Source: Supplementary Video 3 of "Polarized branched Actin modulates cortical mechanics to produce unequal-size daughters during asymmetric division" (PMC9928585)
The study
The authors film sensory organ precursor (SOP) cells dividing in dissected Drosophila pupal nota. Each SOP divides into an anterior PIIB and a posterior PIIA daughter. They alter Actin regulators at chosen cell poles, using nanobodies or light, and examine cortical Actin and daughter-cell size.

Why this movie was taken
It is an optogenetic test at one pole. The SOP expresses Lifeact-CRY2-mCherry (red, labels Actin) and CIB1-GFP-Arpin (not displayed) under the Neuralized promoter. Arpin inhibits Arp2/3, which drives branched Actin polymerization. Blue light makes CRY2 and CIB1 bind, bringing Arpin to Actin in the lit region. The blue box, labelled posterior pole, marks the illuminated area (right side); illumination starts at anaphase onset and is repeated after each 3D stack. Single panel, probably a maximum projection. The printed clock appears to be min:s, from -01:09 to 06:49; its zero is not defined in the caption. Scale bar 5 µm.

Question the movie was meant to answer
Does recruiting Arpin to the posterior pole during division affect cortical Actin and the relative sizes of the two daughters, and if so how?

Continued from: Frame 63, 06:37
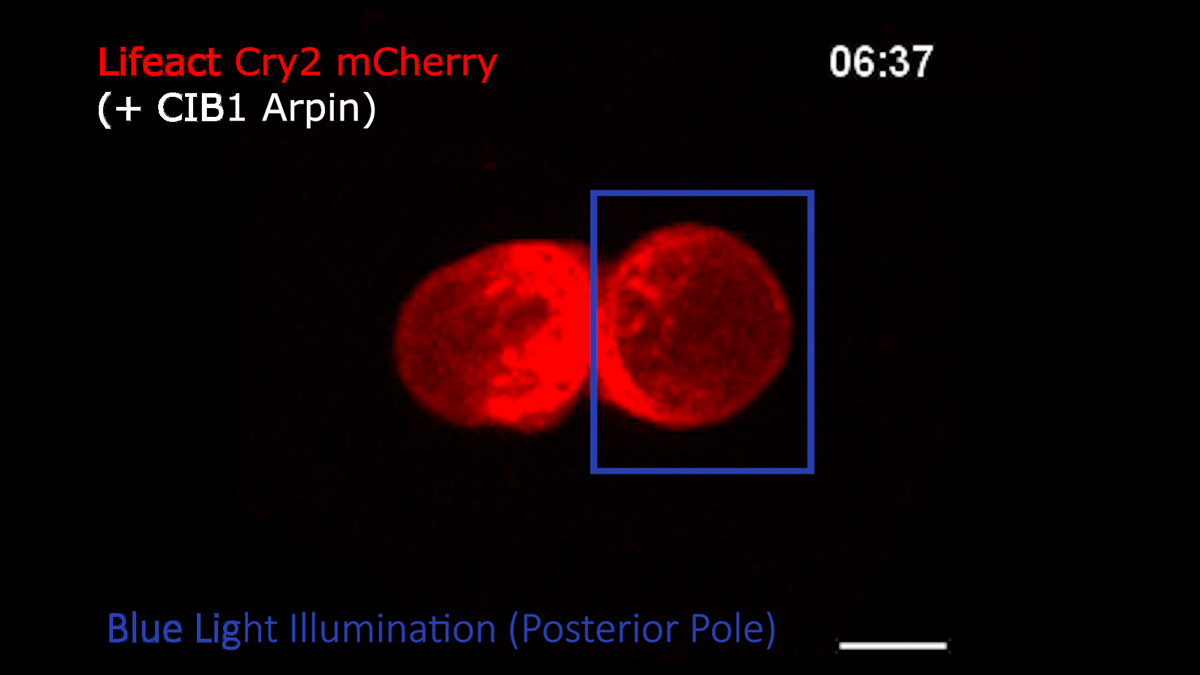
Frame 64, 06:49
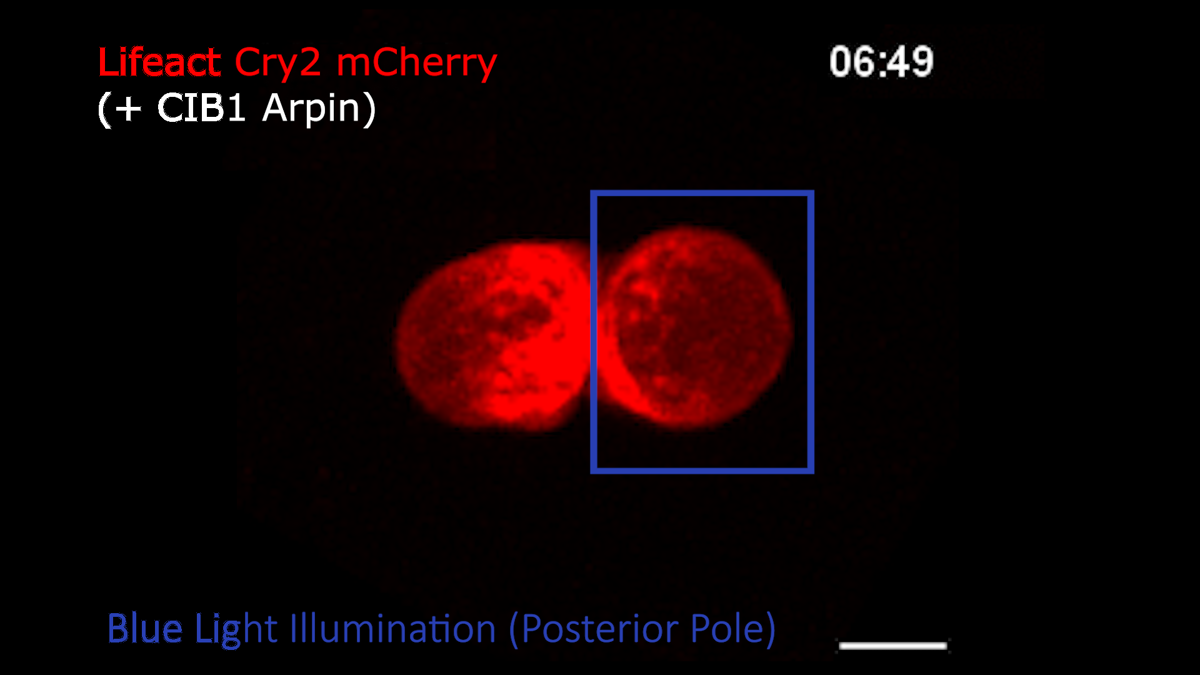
The two daughters hold their shape over these last 12 s, so the relaxation after furrowing has nearly settled. The pair stays just under 19 µm long, and the small clefts beside the junction persist. PIIA keeps its crescent of Actin facing its sister and PIIB its denser band, so the Actin at the new contact is sustained on both sides. The curved strands inside PIIA now look like separate spots, and PIIB's inner edge is rearranged. Filaments probably turn over quickly there, but one time step cannot separate this from noise.

The division ends with a dim, thin-rimmed posterior PIIA that is slightly broader than PIIB (about 9.6 against 9.1 µm) but no larger in projected area. In the unmanipulated SOP (Supplementary Video 1), the posterior daughter keeps a bright polar rim during furrowing and ends nearly twice its sister's projected area. Near-equal daughters with weak posterior Actin therefore fit Arpin limiting branched Actin and posterior expansion. However, this cell's posterior cortex was already relatively weak before illumination, so a firm link needs the same construct filmed without light, several cells and measured volumes.

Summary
The sensory organ precursor divides by balancing internal pressure, spindle-driven elongation and ring contraction against its cortex. Until about -00:12 it stays round, about 13 µm across and probably pre-anaphase, with Lifeact densest along one anterior-lateral flank and weaker posteriorly. Posterior illumination begins at 00:00, as the cell enters anaphase. By 00:45 it is about 14 µm long; its posterior rim has strengthened slightly while the anterior tip begins to fade.

Furrowing starts on the flank opposite the dense Actin around 00:45-01:30 and becomes two-sided by 01:53. From 00:45 to 02:16 the illuminated posterior rim loses about 40% of its Lifeact. By 03:13 the cell is about 18.7 µm long with a 7 µm waist, Lifeact gathers beside the furrow in future PIIB, and both poles are equally dim. The outlined waist stops narrowing at just over 6 µm by 03:47, and elongation peaks at about 19.5 µm near 04:55. The daughters then round up and press together, and by 06:49 Actin lines their contact on both sides: a dense band in PIIB and a weaker crescent in PIIA. PIIA ends slightly broader (about 9.6 against 9.1 µm) but no larger in projected area.

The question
The movie supports, without proving, that recruited Arpin removes posterior Actin and reduces the size difference. The comparison with the unmanipulated SOP (Supplementary Video 1) is what makes it informative. There the anterior tip is also dim, but the posterior rim stays about 1.5 times brighter and the posterior lobe is about 1.7 times the anterior one in projected area during late furrowing. Here the posterior rim falls to the anterior level (03:13) and the daughters become equal to within a few percent (04:21). So anterior clearing is normal, while posterior loss and near-equal daughters are not.

This fits branched posterior Actin supporting PIIA's larger size. Companion movies point the same way: WAVE placed anteriorly gives a larger anterior daughter (Supplementary Video 2), and WAVE recruited locally flattens the contour (caption of Supplementary Video 5). Branched Actin may thus make the cortex resist bending and stay flatter, giving a larger lobe. However, this is one cell against one control carrying a different Lifeact construct, its posterior was already weaker at -01:09 than in that control, and Arpin recruitment is not displayed. The same construct without light, illuminated cells without Arpin, and measured volumes are still needed.

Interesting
First, the furrow ingressed later on the Actin-rich flank. A denser cortex might resist bending, or the ring might assemble unevenly. The delay is clear, its cause uncertain. Imaging tagged myosin while locally cutting or depleting that flank's Actin could separate these.

Second, the posterior rim did not fall at once: it rose slightly for 45 s in the light and then dropped quickly. Arpin may need time to accumulate, or existing branches to turn over, or flow toward the furrow may only then begin. Displaying Arpin at the cortex and tracking sparse Actin speckles at both poles would distinguish these. PIIB's dense band at the furrow is also stronger than in the control at that stage; it may come from this cell's initial lateral patch.

Third, PIIA kept an Actin crescent along one flank that strengthened toward the contact from 03:13 onward, despite continued illumination. Inhibition may be incomplete there, or formins may build it. I am fairly confident of the crescent, but not of its owner, since projected cells can overlap. Labelling each daughter's membrane, displaying Arpin, and inhibiting formins or Arp2/3 after ring closure would test this.

